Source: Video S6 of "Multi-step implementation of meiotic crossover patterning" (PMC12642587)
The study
The authors image recombination sites in the germline of living, immobilised C. elegans adults to investigate when and how some double-strand break sites are chosen to become crossovers.

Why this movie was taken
It follows a single mid-pachytene nucleus as a 3D render, from spinning-disk confocal stacks. The worm expresses Halo::COSA-1 (a pro-crossover factor marking recombination sites, labelled with far-red JF639 dye) and SYP-1::mNeonGreen (synaptonemal complex, which assembles between paired homologous chromosomes). Left: rendered fluorescence, apparently COSA-1 in magenta and SYP-1 in grey; the paler magenta halos are probably computed spot fits. Right: the same nucleus, with traced synaptonemal complexes as coloured lines and the COSA-1 spots assigned to them as spheres. Stacks were taken every 1 min; the printed clock runs from 1 to 39 min, but the file has only 28 frames, so time points are missing (probably excluded for worm movement). The box is labelled 2 µm.

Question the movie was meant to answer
How do individual COSA-1 foci behave along each chromosome over time?

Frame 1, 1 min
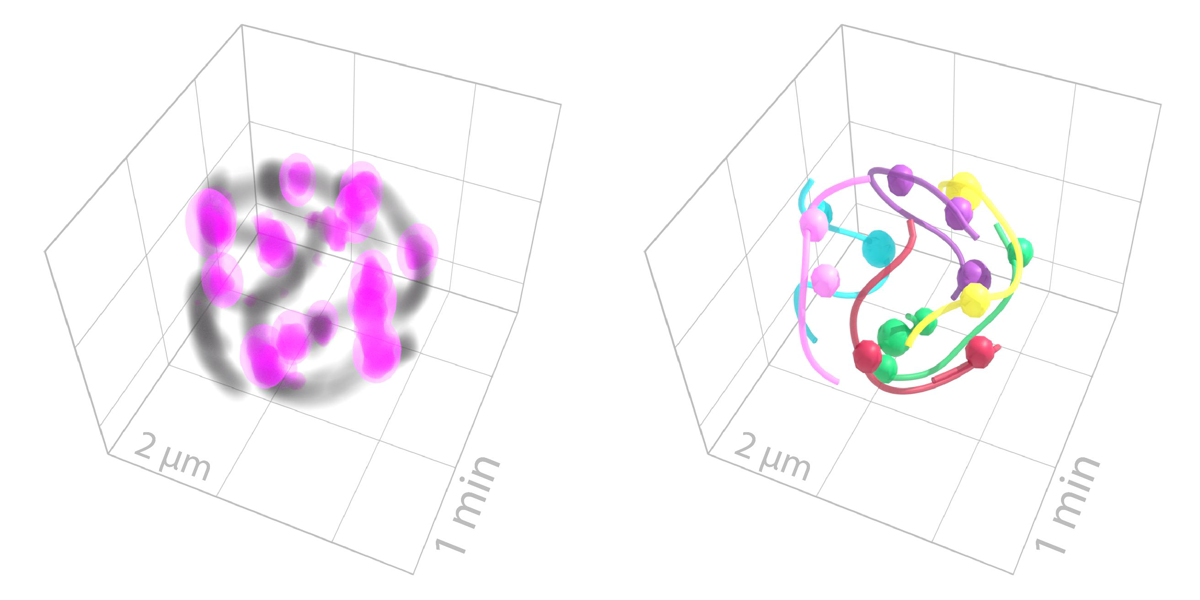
This is a meiotic nucleus in mid-pachytene, when each of the worm's six homologous chromosome pairs is held along its length by a synaptonemal complex (SC), marked here by SYP-1. Programmed double-strand breaks are being repaired within this structure. Each pair receives several breaks, yet from other work nearly every pair ends with a single crossover, enough to link the homologs until they separate at meiosis I. COSA-1 helps mature crossover intermediates. By late pachytene it typically marks one bright site per pair, about six per nucleus. The movie asks how that sparse pattern arises: whether COSA-1 foci persist, disappear, brighten, merge or move along their SC.

At the start, selection looks unfinished. The SYP-1 tracks curve around the nuclear periphery and are traced as six SCs, consistent with complete synapsis. I count about 15 assigned COSA-1 foci, with two to four on every SC, so each pair still carries more sites than it normally keeps. The foci differ in apparent size and brightness, which may mean unequal COSA-1 loading, though crowded neighbours blur together. Fainter COSA-1 patches remain unassigned and could be weak sites or background. One time point cannot show which foci will last.

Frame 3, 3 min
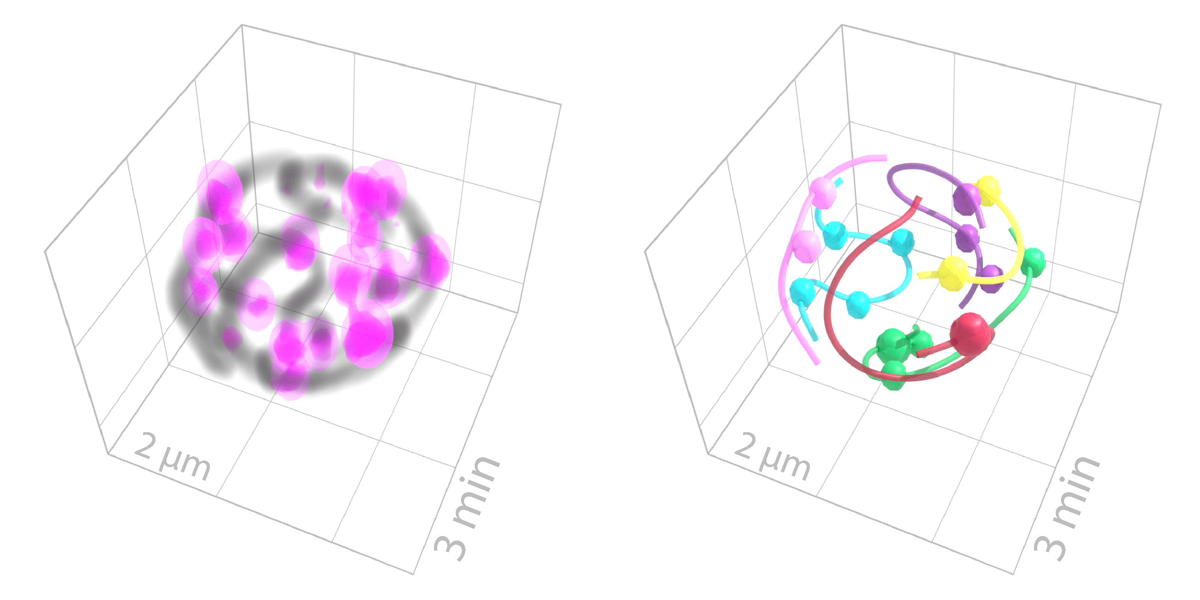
COSA-1 occupancy is changing from minute to minute, although the nucleus as a whole is not yet losing sites: I count about 15, 17 and 16 assigned foci at 1, 2 and 3 min. The most dramatic candidate for loss is on the red-traced SC. Its two foci are both strong at 2 min, but by 3 min only one is assigned, and it looks larger than at the start. A faint COSA-1 patch remains near the other site, so COSA-1 may have dropped there rather than slid away. Assignment of that signal to the crowded green-traced SC nearby is an alternative.

A cleaner loss is on the purple-traced SC, which doubles back in a wide fold. Its focus at the fold is present at 1 and 2 min and leaves only a thin patch at 3 min, with no crowded neighbour to take the signal. Another purple focus appears at 2 min on the lower arm and stays. The cyan SC goes from two foci to four, and the extra pair persists through 3 min. Weak sites may be recruiting COSA-1 past detection, although turning of the SCs may have separated overlapping signals. The SCs shift and reorient but stay continuous, so synapsis appears intact.

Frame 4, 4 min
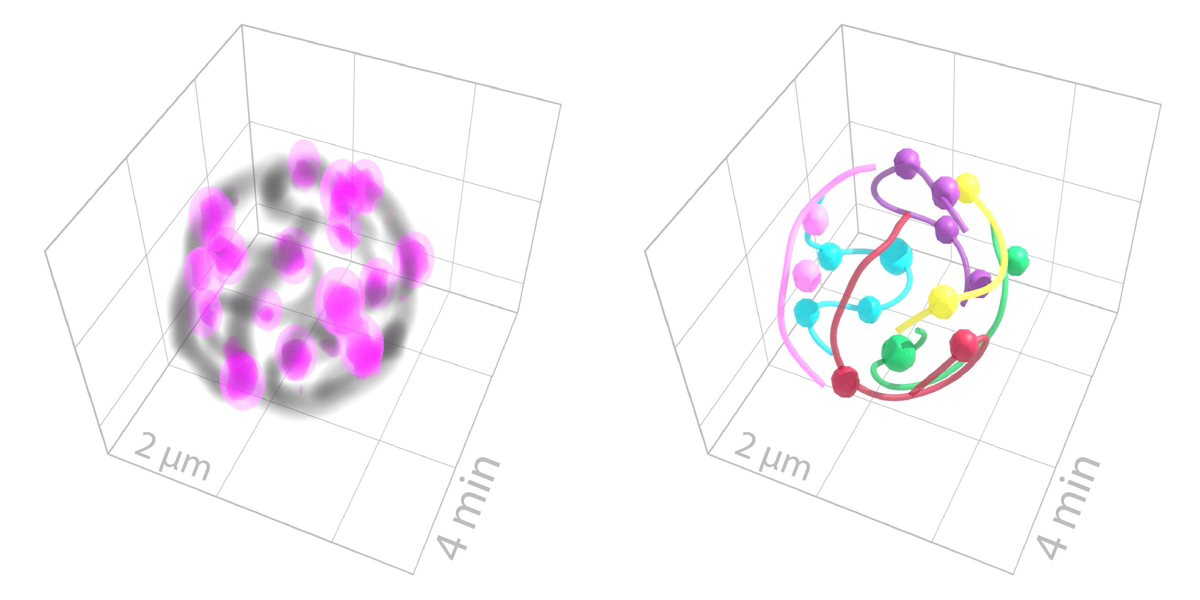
The red-traced SC again carries two strong COSA-1 foci, so the loss I suggested at 3 min was not lasting. The faint patch I took for its remnant is still visible beside the restored bright focus, which makes it a poor match for that site. More likely, the site was among the foci assigned to the crowded green-traced SC, which falls from four to two. A rapid drop and reloading of COSA-1 within a minute is possible but less economical. Another former green focus persists only as a weak unassigned patch, so that site may really have dimmed.

The purple-traced SC gives the first clean example of a site reloading. Its focus at the fold between the two arms, lost at 3 min, is back at 4 min in about the same place, with the fold well separated from other signals. That on-off-on sequence over consecutive minutes fits COSA-1 leaving and returning to a site that itself remains, though a brief dip below detection cannot be excluded. The cyan SC keeps its four foci. With about 16 foci in total and two to four per continuous SC, the nucleus shows no net selection yet.

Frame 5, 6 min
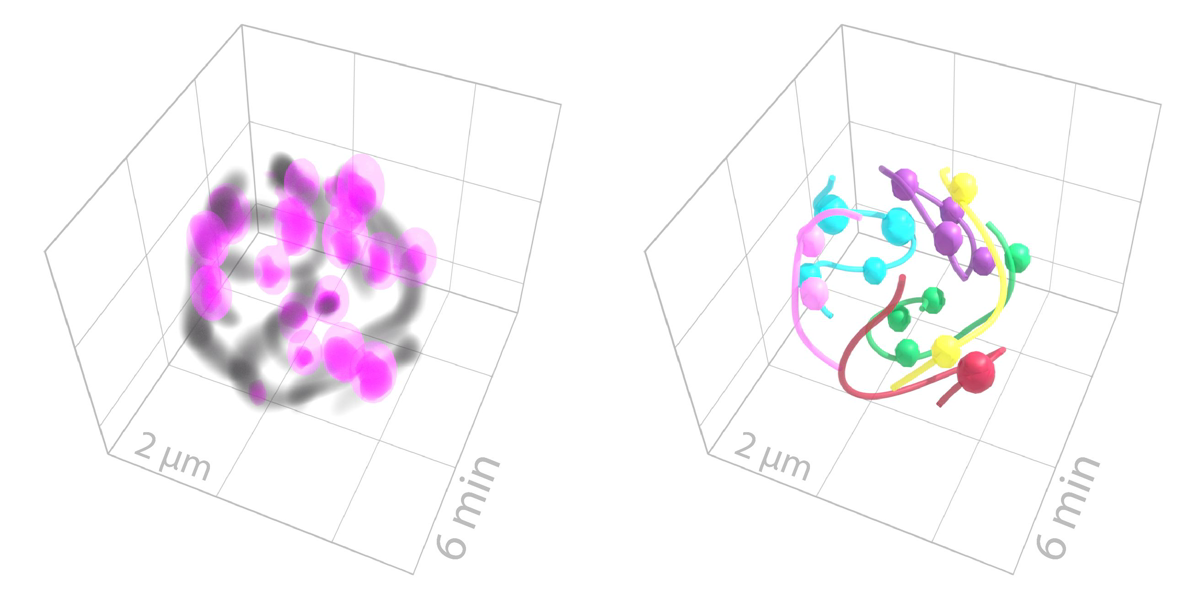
The second COSA-1 site on the red-traced SC again seems to lose protein, this time with better evidence for dimming in place. Its strong focus of 4 min is gone, and a small, unassigned COSA-1 patch sits on that SC in about the same region. The other red focus stays strong and looks larger, which would fit unequal COSA-1 retention. However, the green-traced SC returns from two foci to four, just as it did when red last dropped to one, so an assignment swap remains possible. Its three clustered foci are all small, so a simple swap would also require the red site to have weakened.

The yellow SC and its lower focus move together, with the focus still near the same end, so chromosome movement explains that shift without sliding along the SC. The purple and cyan SCs keep four foci each. With about 17 foci in total, the nucleus still shows no net thinning of sites.

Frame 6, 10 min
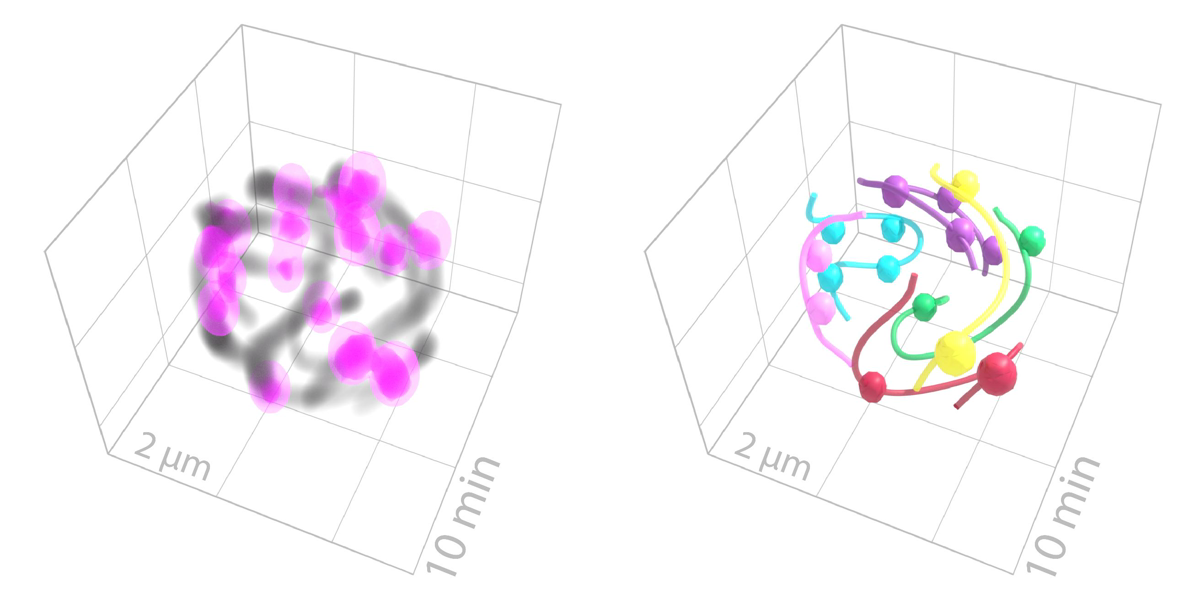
COSA-1 has left two sites on the green-traced SC. Of the three clustered foci there at 6 min, one remains. The SC tip beyond it is now bare, and no separate signal marks the third site, so both losses appear in the fluorescence itself. The red SC gains a focus over the same interval, but that focus lies at its own bend, well away from the green cluster, so an assignment swap does not explain this change.

The red focus develops where the weak, unassigned patch lay at 6 min, suggesting that a faint site recruited COSA-1 rather than that a focus slid there. Whether it is the strong site seen at 4 min remains unclear.

Loading may be becoming more unequal: the lower yellow focus is larger and the strong red focus persists, while two cyan foci shrink. Redistribution from weak to strong sites is possible but not shown. With about 16 foci in total, selection remains unsettled, and the four-minute gap hides how quickly the green sites emptied.

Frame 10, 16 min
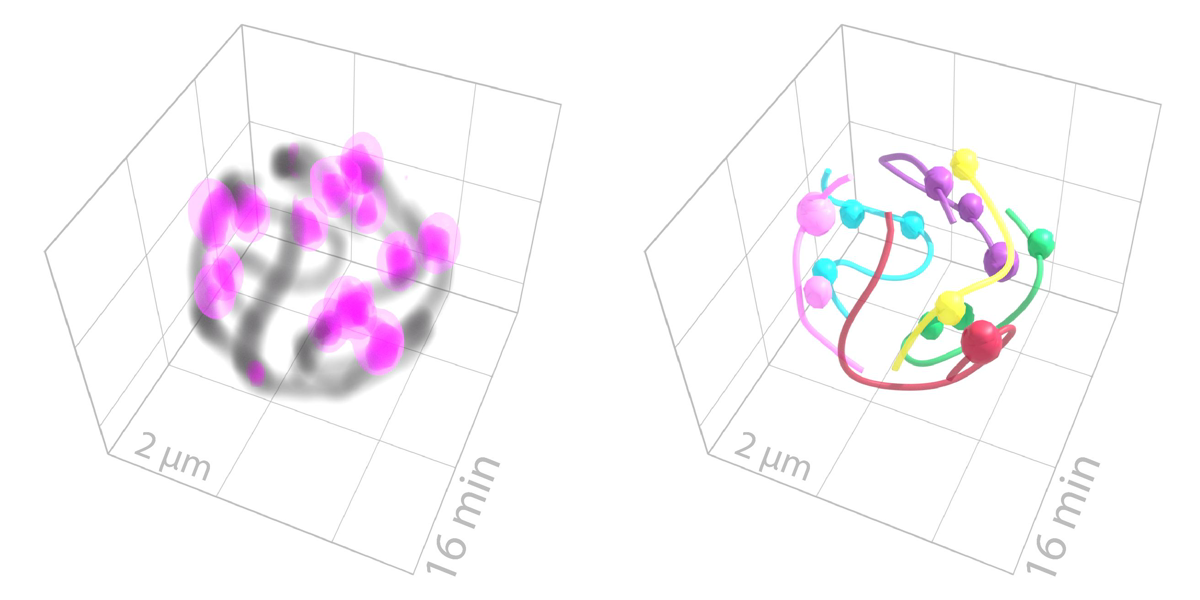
COSA-1 keeps coming and going at weak sites while stronger ones persist, which fits reversible loading before selection is complete. The bend site on the red-traced SC holds a focus from 10 through 14 min, then nearly vanishes by 15 min. Its position is bare in the fluorescence itself, so a tracing swap cannot explain the drop. A small, unassigned patch sits there again at 16 min. The other red focus persists throughout.

The green SC's bare tip regains a weak focus by 14 min that lasts through 16 min, so the losses I reported at 10 min were not all final. One weak cyan site also reappears only at 15 min. The purple focus at the fold of its SC is gone by 11 min and stays unassigned, with only a small patch there at 16 min. This gap is longer than the one-minute gap at the same fold at 3 min, but that earlier return means it need not be final.

The lower yellow focus shrinks by 11 min, weakening my suggestion of growing inequality. With about 14 foci, thinning is slight, and at 16 min only the red SC is down to one assigned site.

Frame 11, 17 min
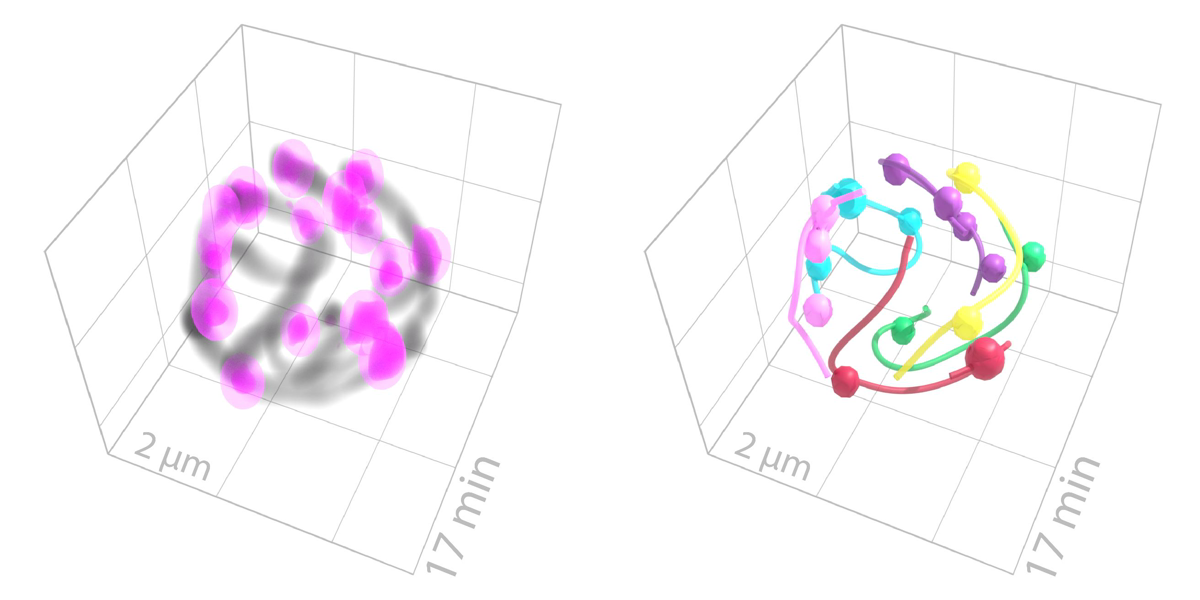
Weak recombination sites are refilling with COSA-1, so losing signal for several minutes does not mean a site has been abandoned. The bend site on the red-traced SC held only a small patch at 16 min and is now a clear focus at the same bend, while its strong partner persists. The purple SC also regains the focus at its fold, where only faint signal lay a minute ago, after a gap of about six minutes. Both sites brighten in place, which favours reloading over sliding.

The green SC does the opposite. Its tip, now swung clear of the yellow focus, keeps only a faint, unassigned patch, so that weak site has probably dimmed again. The pink SC's third focus may simply be its large upper focus resolved into two as the SC turned.

With about 16 foci, the slight thinning has reversed. A repair intermediate probably persists at these sites while COSA-1 comes and goes, though the movie does not label it.

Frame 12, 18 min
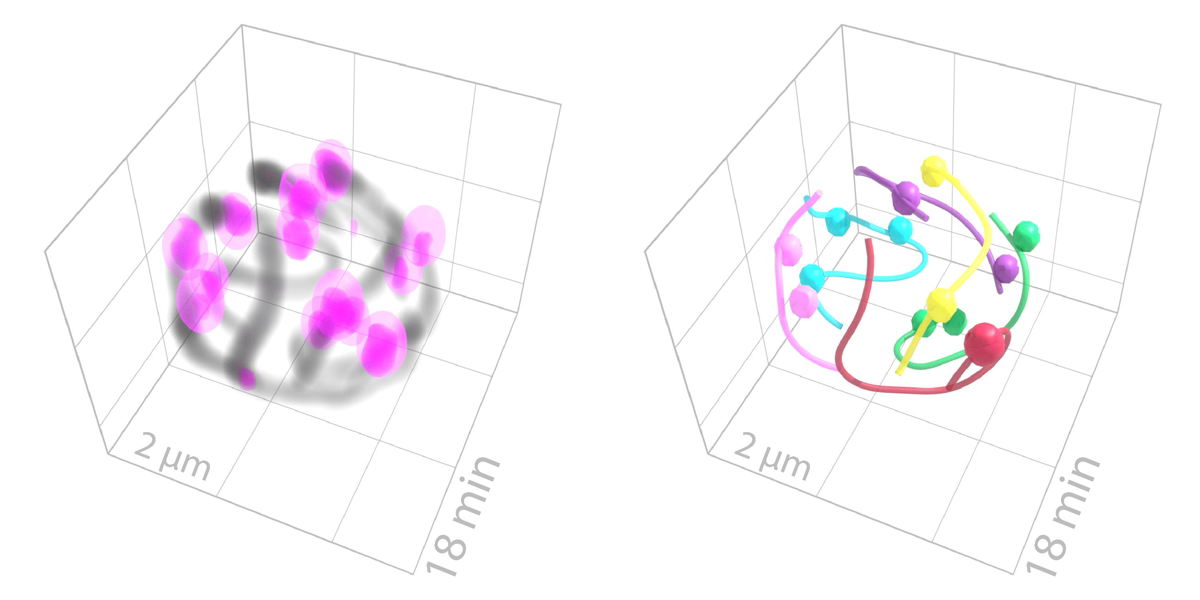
Several weak sites lose COSA-1 together within this minute, while the strongest ones hold. The bend site on the red-traced SC, refilled at 17 min, is again a small, unassigned patch in the same place, and its strong partner persists. The purple SC drops from four foci to two: its fold is now bare, so the reloading I reported there was brief. One of its two middle foci, which lie close together because the fold brings the arms side by side, has probably faded to the small patch nearby. The outer green focus and the lower pink one also look dimmer in place.

The green SC's tip is again assigned a focus, but only as it swings back beside the bright yellow focus, with no distinct core of its own. Spillover could therefore explain this and may also have inflated its earlier "recovery".

About 13 foci remain, the lowest count so far. Because these sites have refilled before, this probably reflects weak, reversible COSA-1 binding rather than completed selection.

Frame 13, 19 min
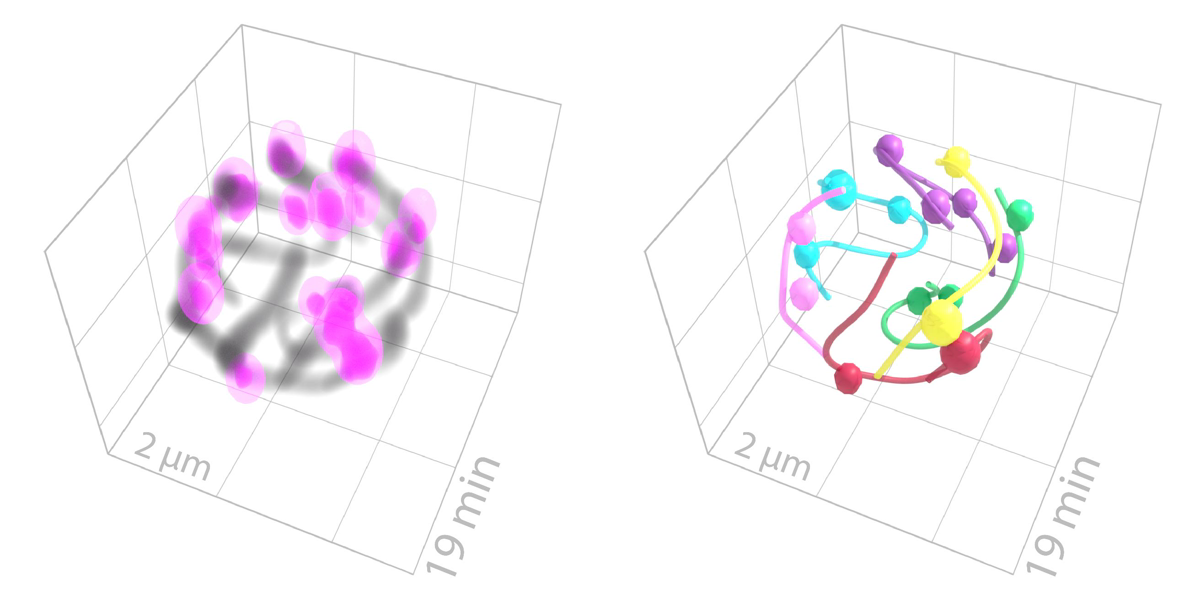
Three weak sites recover COSA-1 within a minute, so the dip at 18 min was not a lasting loss of recombination sites. The bend site on the red-traced SC goes from a small patch to an assigned focus in place, and the purple SC regains both its fold focus and the second of its middle pair. That middle focus returns beside the patch left at 18 min, and the bare purple fold clearly regains its own signal, so reloading fits better than sliding. Because sites on different SCs dipped and recovered together, a brief change in detection could contribute.

Strong sites also vary: the lower yellow focus and the cyan focus near an SC end look larger, probably through extra loading, though the yellow one now overlaps its strong red neighbour. The green tip's signal still overlaps yellow and remains uncertain.

With about 16 foci, two to four per SC, the nucleus again shows no net thinning. The repair sites probably outlast their COSA-1 gaps.

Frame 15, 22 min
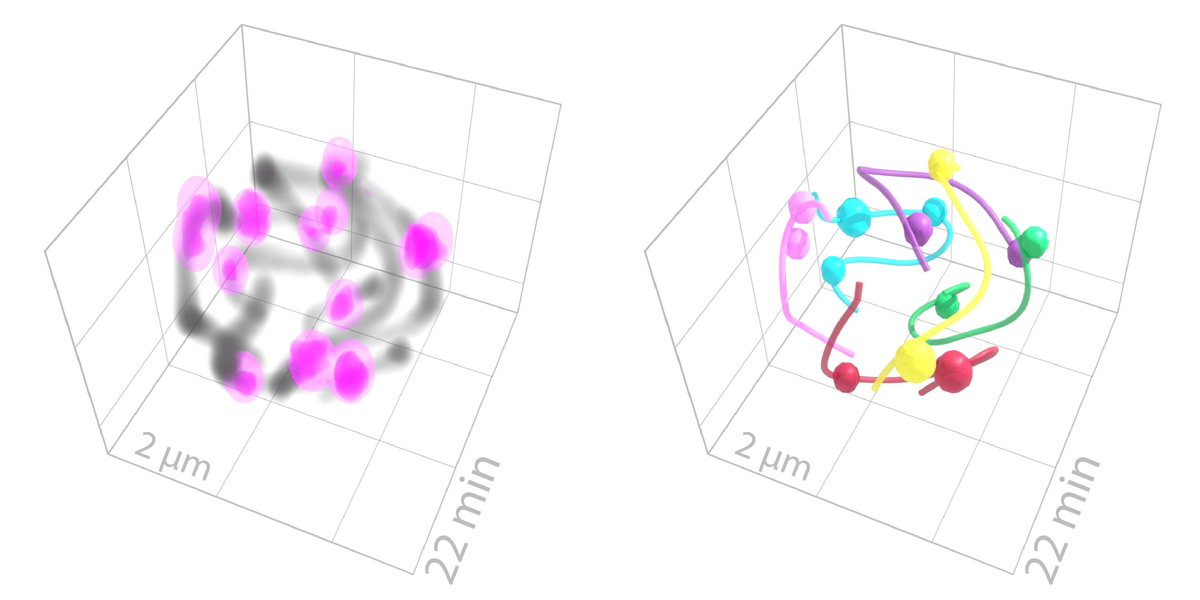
The nucleus again loses COSA-1 from several weak sites, falling from about 16 foci at 19 min and 17 at 20 min to 13 at 22 min. The strong red and lower yellow foci persist, and the red bend site keeps its weaker focus. The purple SC drops from four foci to two: its fold is bare, and one middle site has probably dimmed to a tiny, unassigned speck.

The green SC's tip swung clear of yellow at 20 min and still carried a small core of its own, so spillover was not its only signal. That tip is now bare, making this a better-supported loss.

The pink SC shows three foci at 20 min, two crowded near its upper end and one below. By 22 min the lower site is empty and the close upper pair remains. Loss of COSA-1 from the lower site explains this without any sliding, although the missing minute leaves a short movement possible.

The total matches the 18 min dip, which refilled, so selection cannot yet be called complete.

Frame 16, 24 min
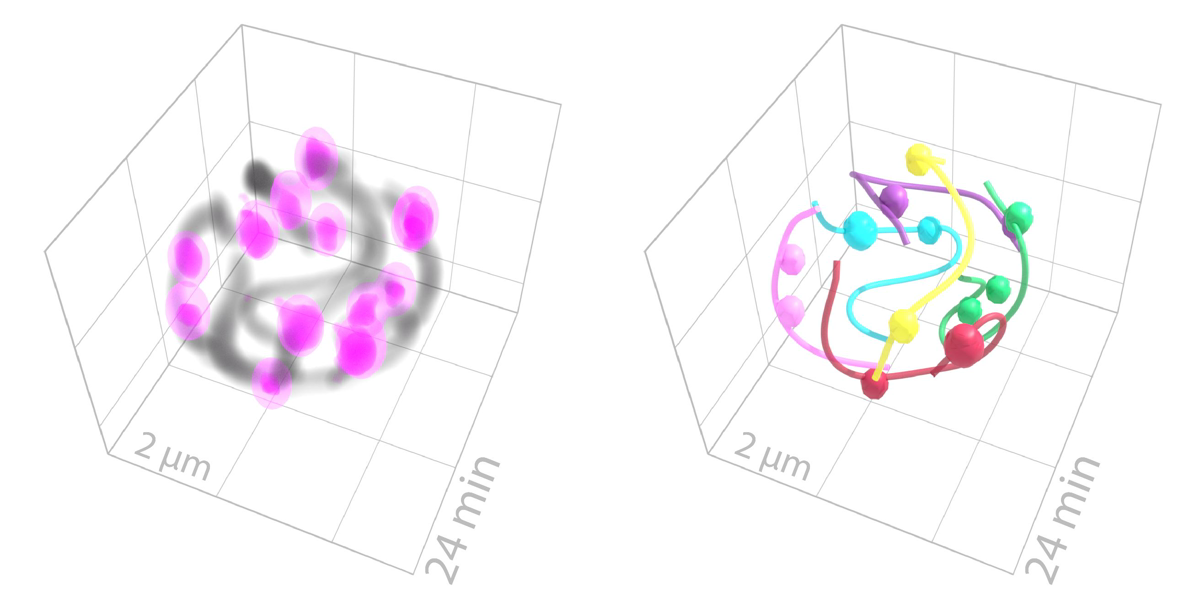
Weak sites change places while the total stays at about 13 foci, counting the purple one hidden behind green. The cyan SC loses its third focus, leaving only a tiny, unassigned speck at the same bend, which is what COSA-1 unloading in place would leave; sliding would have carried the focus along the SC. The green SC does the reverse: its bare tip again carries a small focus, distinct from its neighbour and clear of the yellow signal. The loss I called better supported was therefore probably another gap in loading.

The two pink foci now sit farther apart and farther from their SC's upper end. The lower site may have refilled as the upper pair dimmed to one, though sliding or tilting remains possible.

The strong red focus holds, and the lower yellow one looks slightly smaller. Purple stays at two foci with its fold bare, so the low count has outlasted the 18 min dip, but continued exchange argues against completed selection.

